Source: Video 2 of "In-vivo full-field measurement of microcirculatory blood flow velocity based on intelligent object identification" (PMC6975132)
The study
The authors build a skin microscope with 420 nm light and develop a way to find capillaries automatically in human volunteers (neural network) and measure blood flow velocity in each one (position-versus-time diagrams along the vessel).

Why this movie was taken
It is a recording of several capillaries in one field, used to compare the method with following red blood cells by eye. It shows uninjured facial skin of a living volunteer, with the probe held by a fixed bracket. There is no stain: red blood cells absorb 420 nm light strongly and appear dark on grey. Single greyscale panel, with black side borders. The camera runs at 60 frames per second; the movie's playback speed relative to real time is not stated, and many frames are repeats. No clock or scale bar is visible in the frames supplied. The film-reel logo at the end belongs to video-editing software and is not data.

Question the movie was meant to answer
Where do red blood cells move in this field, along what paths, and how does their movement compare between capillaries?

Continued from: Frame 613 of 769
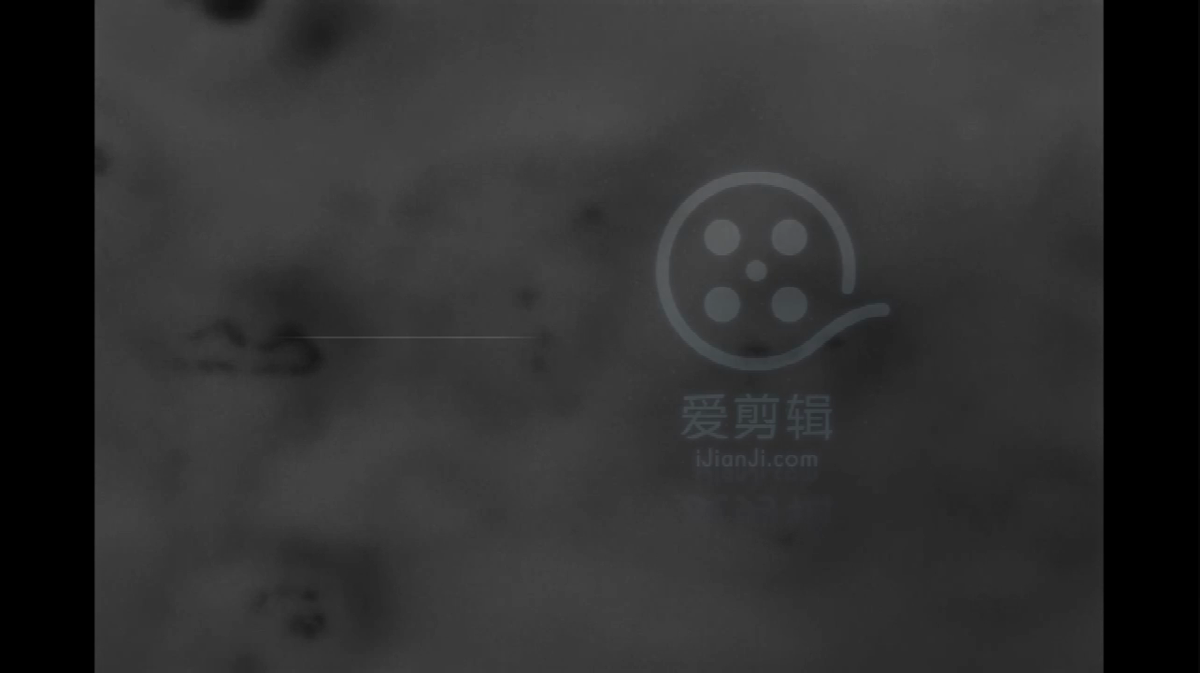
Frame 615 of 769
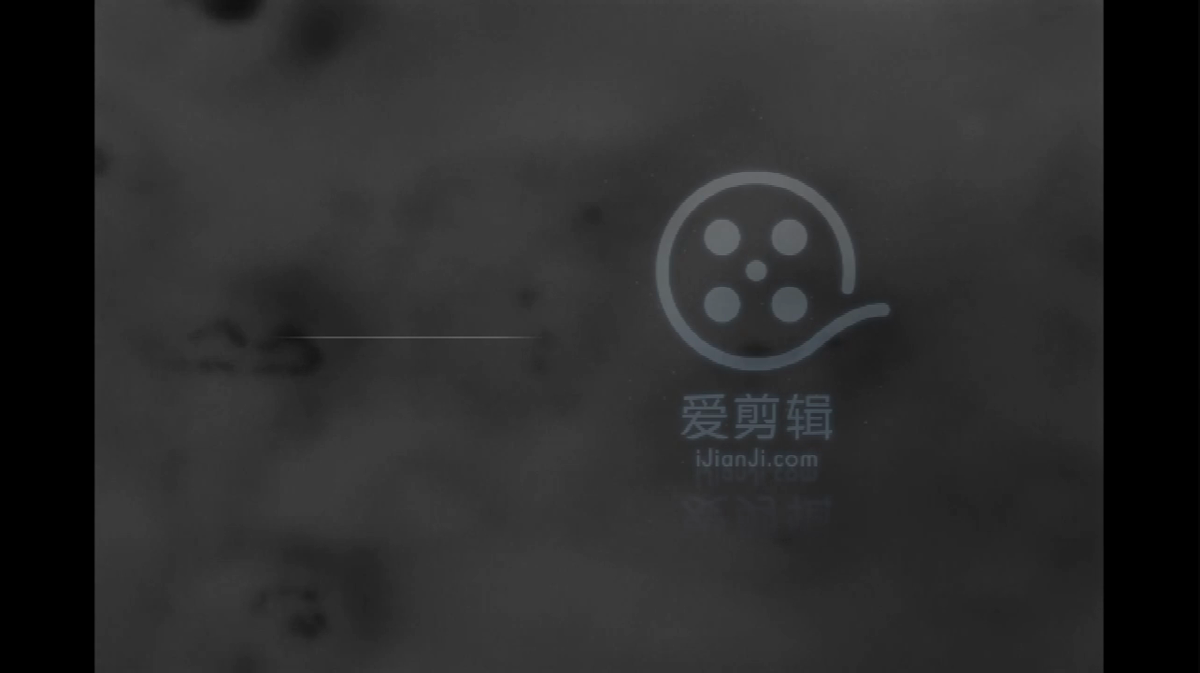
The red cells show no movement in this very short interval, so it adds nothing about flow. The hairpin capillary keeps its separated upper-limb cells, the plasma gap before its crest and its occupied lower limb. The vessel below keeps its compact lower group, and the central loop still has a cell beside its shadowed stretch, while those at its bend have nearly dissolved into the background. Across the field, one dark group persists, and the fainter cells near the shadow can no longer be judged because the closing logo lies over them.

All the vessels and the surrounding skin lose contrast together as the picture fades, so the paler cells do not indicate emptying or lower haemoglobin. The same picture is still being held, which explains the shared stillness without any stall in flow.

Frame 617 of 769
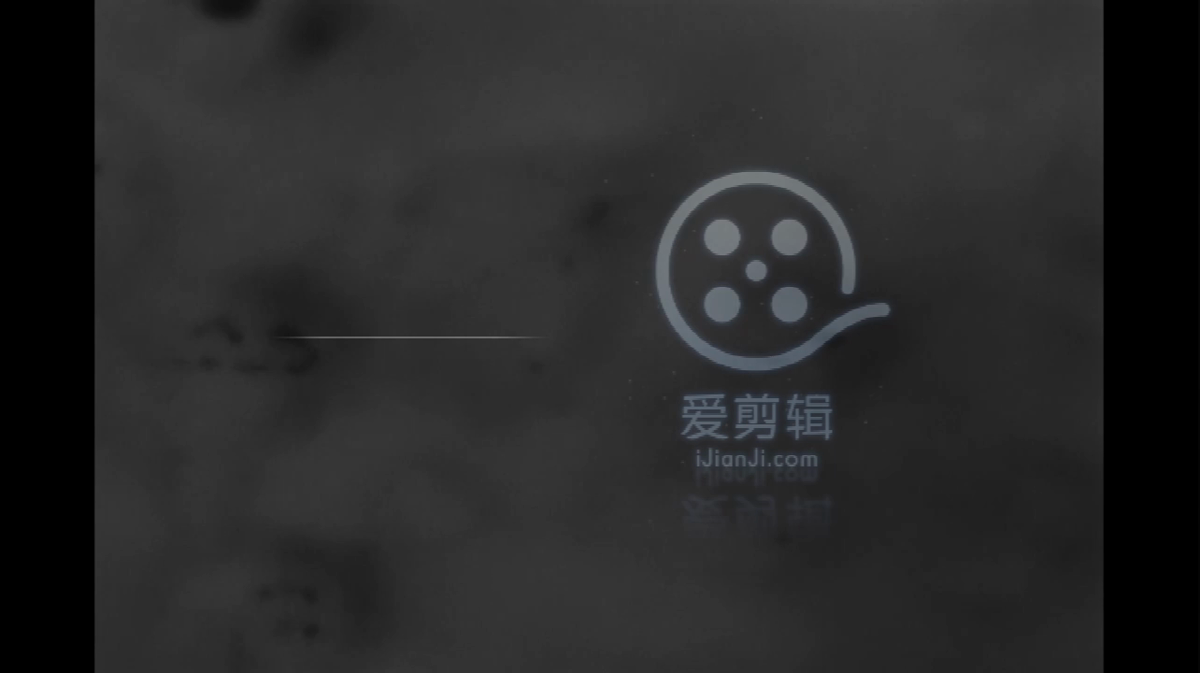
Red cells are still moving through the capillaries: a new picture arrives beneath the fade and the cell patterns change together. The surrounding shadows have barely moved, so neither skin drift nor uniform dimming explains it.

The hairpin's crest, densely filled before, now holds looser cells, and the lower limb carries distinct, separated ones. In the vessel below, the compact group has given way to a few spaced cells around its bend. In the central loop, a cell now stands in the near limb below the shadowed stretch and the group at the bend has thinned, which fits the loop's established passage from bend to shadow, though one step at this contrast cannot be matched cell by cell. Across the field, the logo now lies over the vessel, so the loss of its last dark group cannot be read as plasma replacing cells.

Flow therefore persists in several capillaries at once, and the earlier stillness came from repeated frames. A single step is too little to give a speed.

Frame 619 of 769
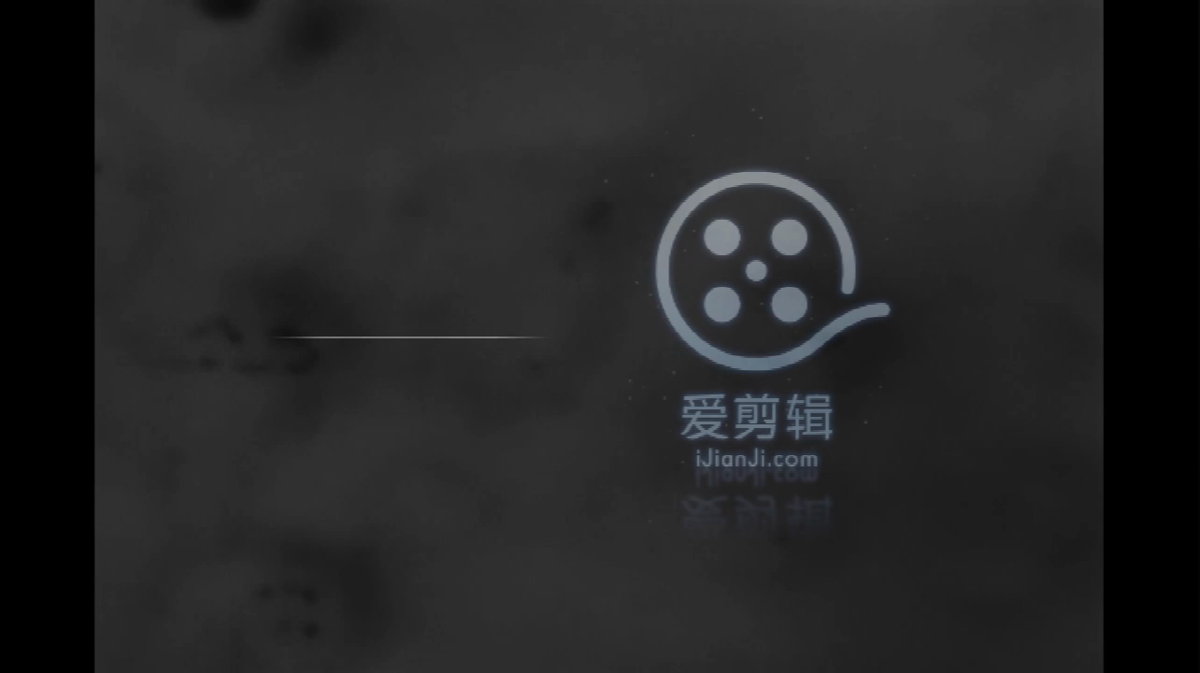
The red cells show no advance over these two frames, so this interval adds nothing about flow. The hairpin capillary keeps its loose cells around the crest and its spaced cells along the lower limb. The vessel below keeps the same few separated cells around its bend, and the central loop still has a faint cell near its bend, below the shadowed stretch. Across the field, the logo hides the vessel and no cell can be picked out with confidence.

All these vessels lose contrast together with the skin around them, so the paler cells reflect the fade rather than emptying or a fall in haemoglobin. Because cell patterns had just changed in several capillaries, a simultaneous stop is unlikely; a repeated camera frame is the simpler explanation, though a very small advance could be missed at this contrast.

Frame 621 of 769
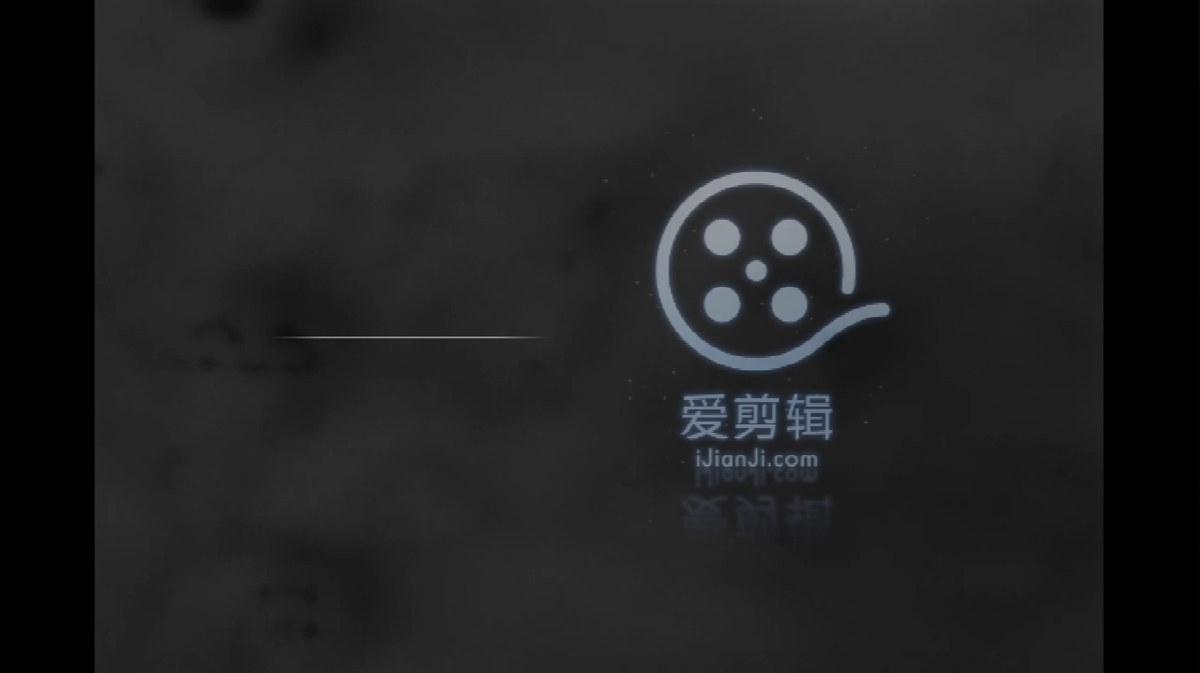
The red cells show no resolvable change of position in any capillary, so these two frames tell us nothing new about flow. The hairpin capillary still has loose cells around its crest and a spaced file along the lower limb, the vessel below keeps its few separated cells around the bend, and the central capillary keeps only a faint trace near its bend. Across the field, red cells can no longer be told apart from plasma-filled vessel.

The deeper shadows and surrounding skin darken along with the vessels, so the loss of contrast is the fade and not a drop in red cell supply. Another repeated camera frame probably explains the stillness better than several capillaries stalling together, although a small advance could now go undetected.

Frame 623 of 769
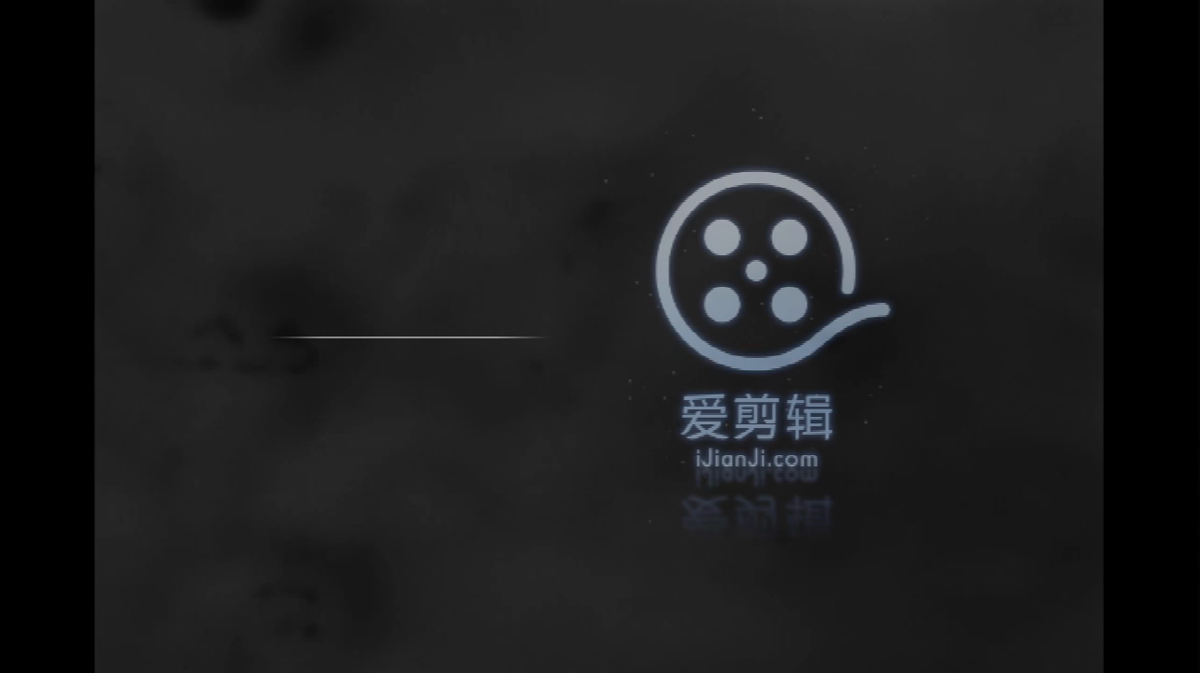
The red cells again keep their places in every capillary where they can still be made out, so this interval adds nothing about flow. The hairpin capillary retains its loose cells around the crest and its spaced file in the lower limb, and the vessel below keeps the same few cells around its bend. The central loop is down to its shadowed stretch and faint traces beneath it, too weak to count as cells. Across the field, occupancy can no longer be judged.

Skin and vessels dim together, so this is the closing fade rather than a loss of red cells. Cell patterns changed across several capillaries a few frames ago and have held since, which fits a repeated camera frame better than a shared stop in flow, although a small advance would now be hard to detect.

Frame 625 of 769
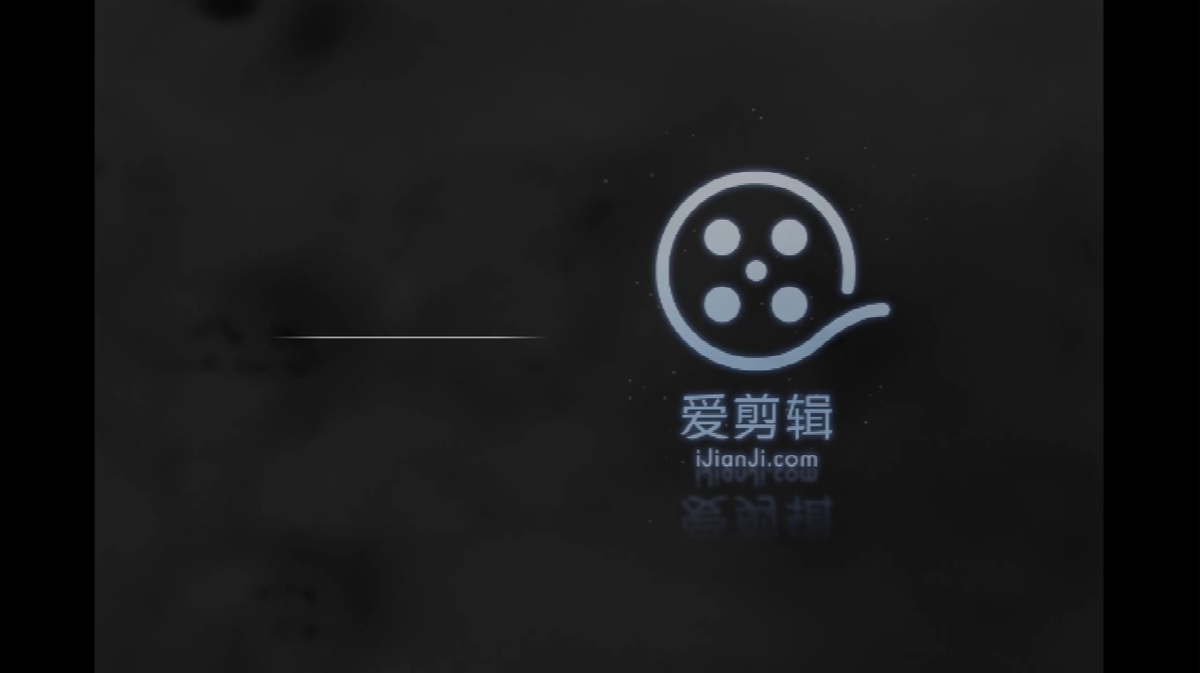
The red cells keep the same arrangement over these two frames, so this interval gives no new information about flow. The hairpin capillary keeps cells at its crest and a file in its lower limb, both fainter than before. The vessel below still shows the same separated marks around its bend. In the central loop little more than the shadowed stretch remains, and across the field cell-filled and plasma-filled vessel look alike.

Skin and deeper shadows darken together with the vessels, so this is not emptying or a fall in haemoglobin. The slight differences in the hairpin and the vessel below are loss of contrast within one repeated picture, and not cells moving on. Flow probably continues underneath, as the changed cell patterns a few frames earlier suggest.

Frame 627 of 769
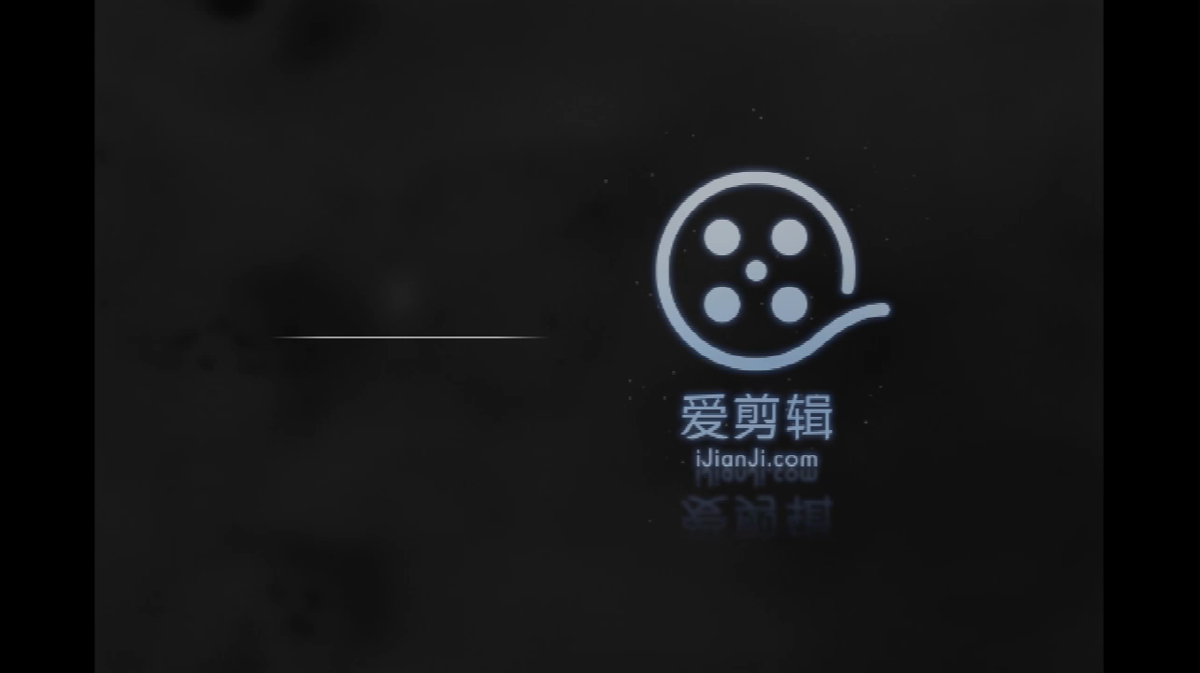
Red cells have moved on again in the vessel below the hairpin, and probably in the hairpin too. Around the bend of the vessel below, the row of marks over the arch has become three separated spots. In the hairpin, the spaced file in the lower limb no longer shows, leaving one compact mark there and a few faint spots in the upper limb; its crest lies partly under the closing title and cannot be judged. Dimming alone should weaken a pattern in place rather than rearrange it, and the surrounding shadows have moved only slightly, so new cells and plasma gaps are the likelier cause. Compression of so dark a picture could still produce part of the change in the hairpin.

This fits flow continuing after the unchanged views, as at the earlier pattern change, and argues against a shared stall. The central loop keeps only its shadowed stretch, and occupancy across the field cannot be judged. No cell can be matched between the two views, so this step gives no speed.

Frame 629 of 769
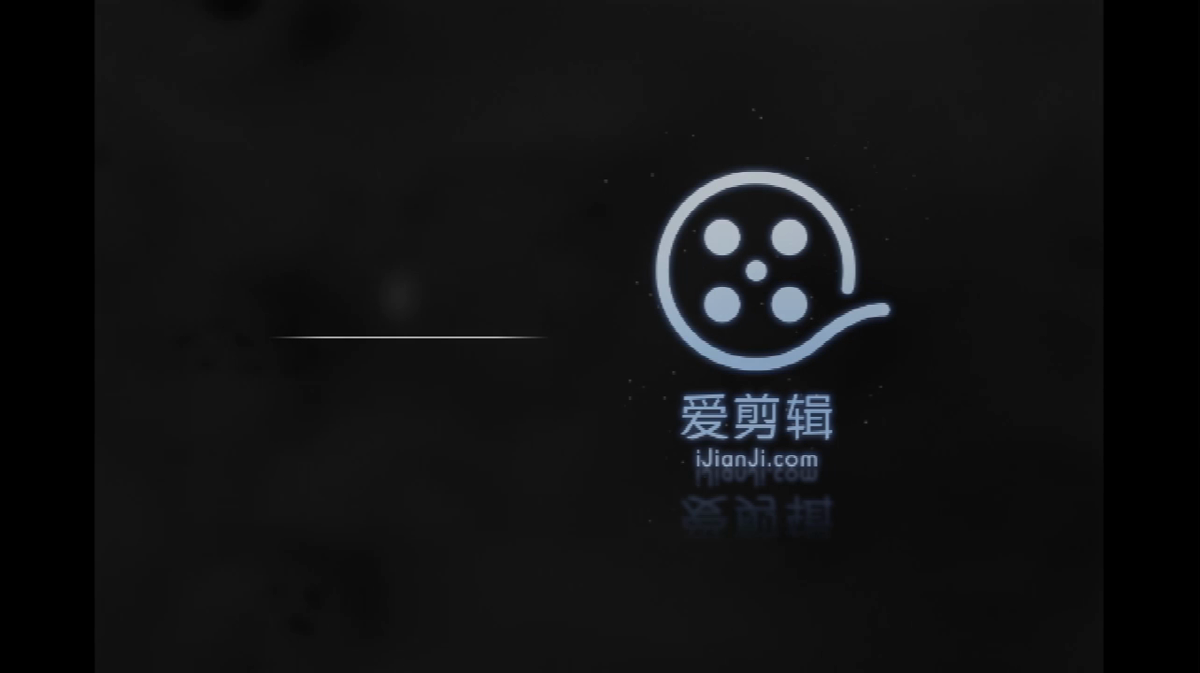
The red cells show no advance over this interval. The vessel below the hairpin keeps its few separated spots around the bend, and the hairpin keeps its compact mark in the lower limb and its faint spots in the upper limb, all dimmer than before.

Their persistence suggests they are real cells rather than compression noise, which supports the rearrangement that preceded them. A repeated camera frame explains the stillness better than stalled flow. In the central loop even the shadowed stretch has almost gone, and occupancy across the field cannot be judged.

Vessels and surrounding skin darken together, so this loss is the fade and not falling perfusion.

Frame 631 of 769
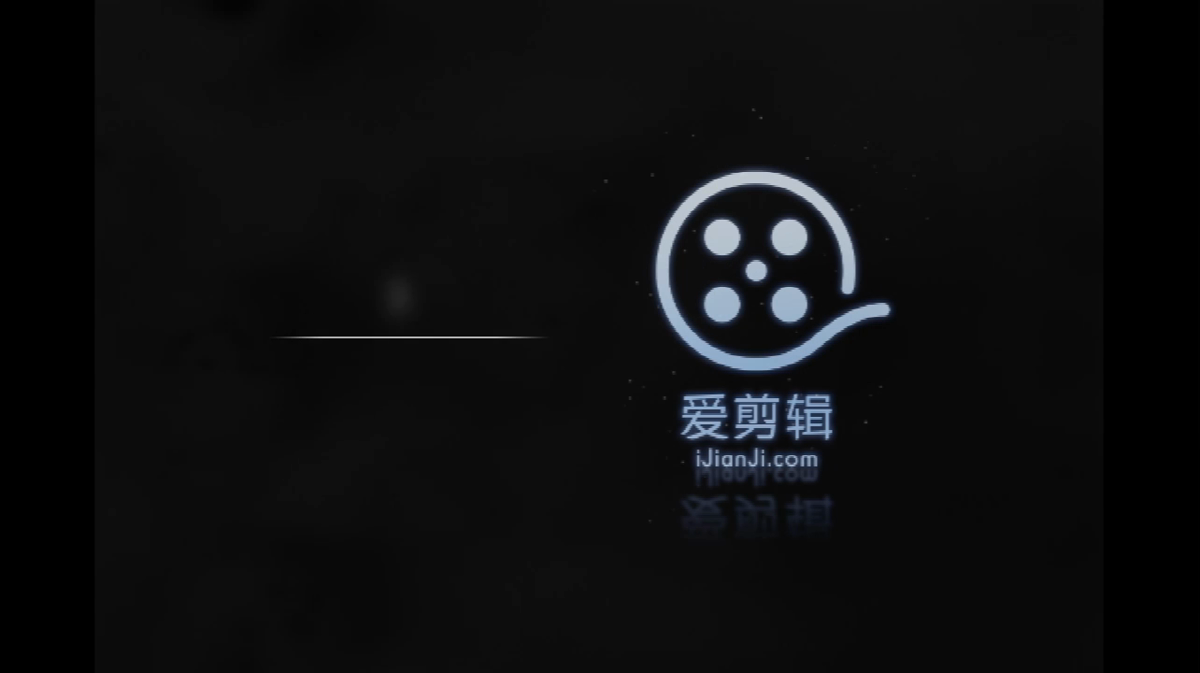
Red cells have dimmed to the limit of detection in every capillary, so this interval says nothing new about flow. The vessel below the hairpin keeps only a bare trace of the spots around its bend, and the hairpin a few marks barely darker than the skin, in the places they held before. The central and opposite capillaries cannot be told from the skin around them; only the dark body at the field's edge and vague shadows are otherwise left.

Tissue and vessels have gone almost black together, so the spots' fading is the closing fade and is not evidence that plasma replaced the cells or that perfusion fell. The unchanged traces fit a picture still being held. Blood was probably still flowing, since cells had rearranged in several capillaries at frame 617 and again in the vessel below at frame 627.

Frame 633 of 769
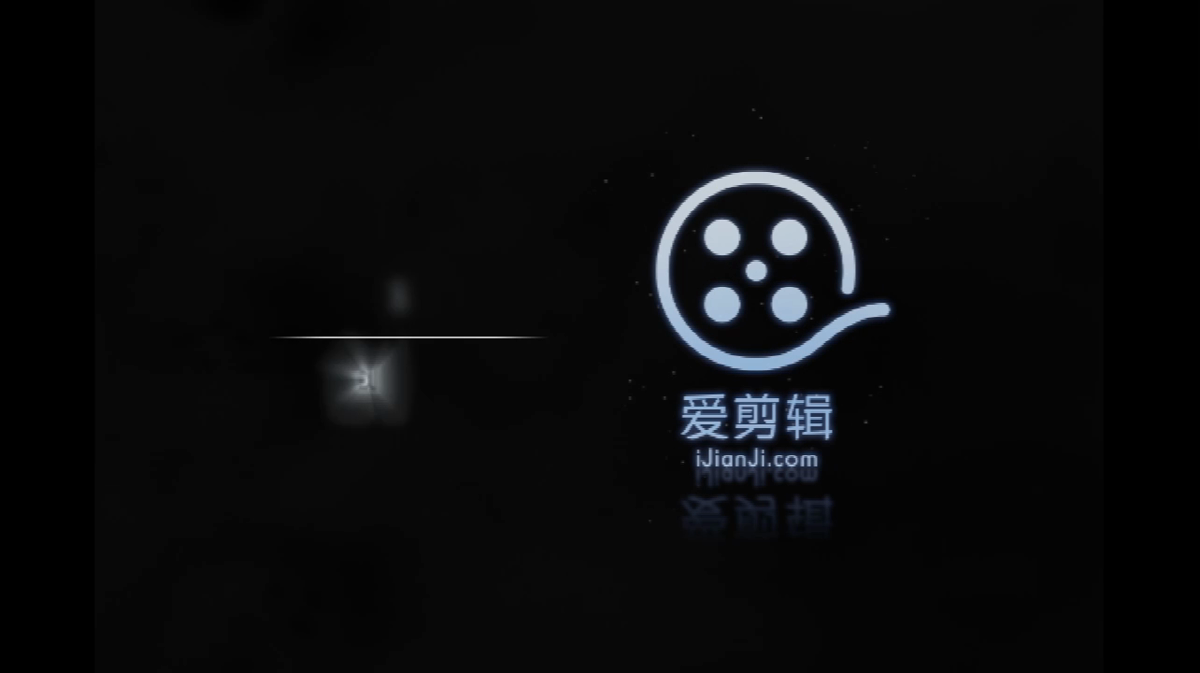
The capillaries and their red cells are now effectively beyond view, so this interval carries no evidence about flow, either for or against it. No hairpin, neighbouring vessel or central loop can be made out, and the skin has lost all but the barest hint of the shadows that marked deeper tissue. The new glow that appears belongs to the editing software's closing title; it is not a cell, a vessel or light returning from the tissue.

Because the whole tissue went dark together, perfusion cannot be said to have fallen. What stands is the earlier record: red cells passing one way along fixed, curved paths, with the capillaries out of step with one another, probably through local control or uneven sharing of cells upstream. The hairpin alone nearly stalled and then refilled, while its neighbours kept moving.

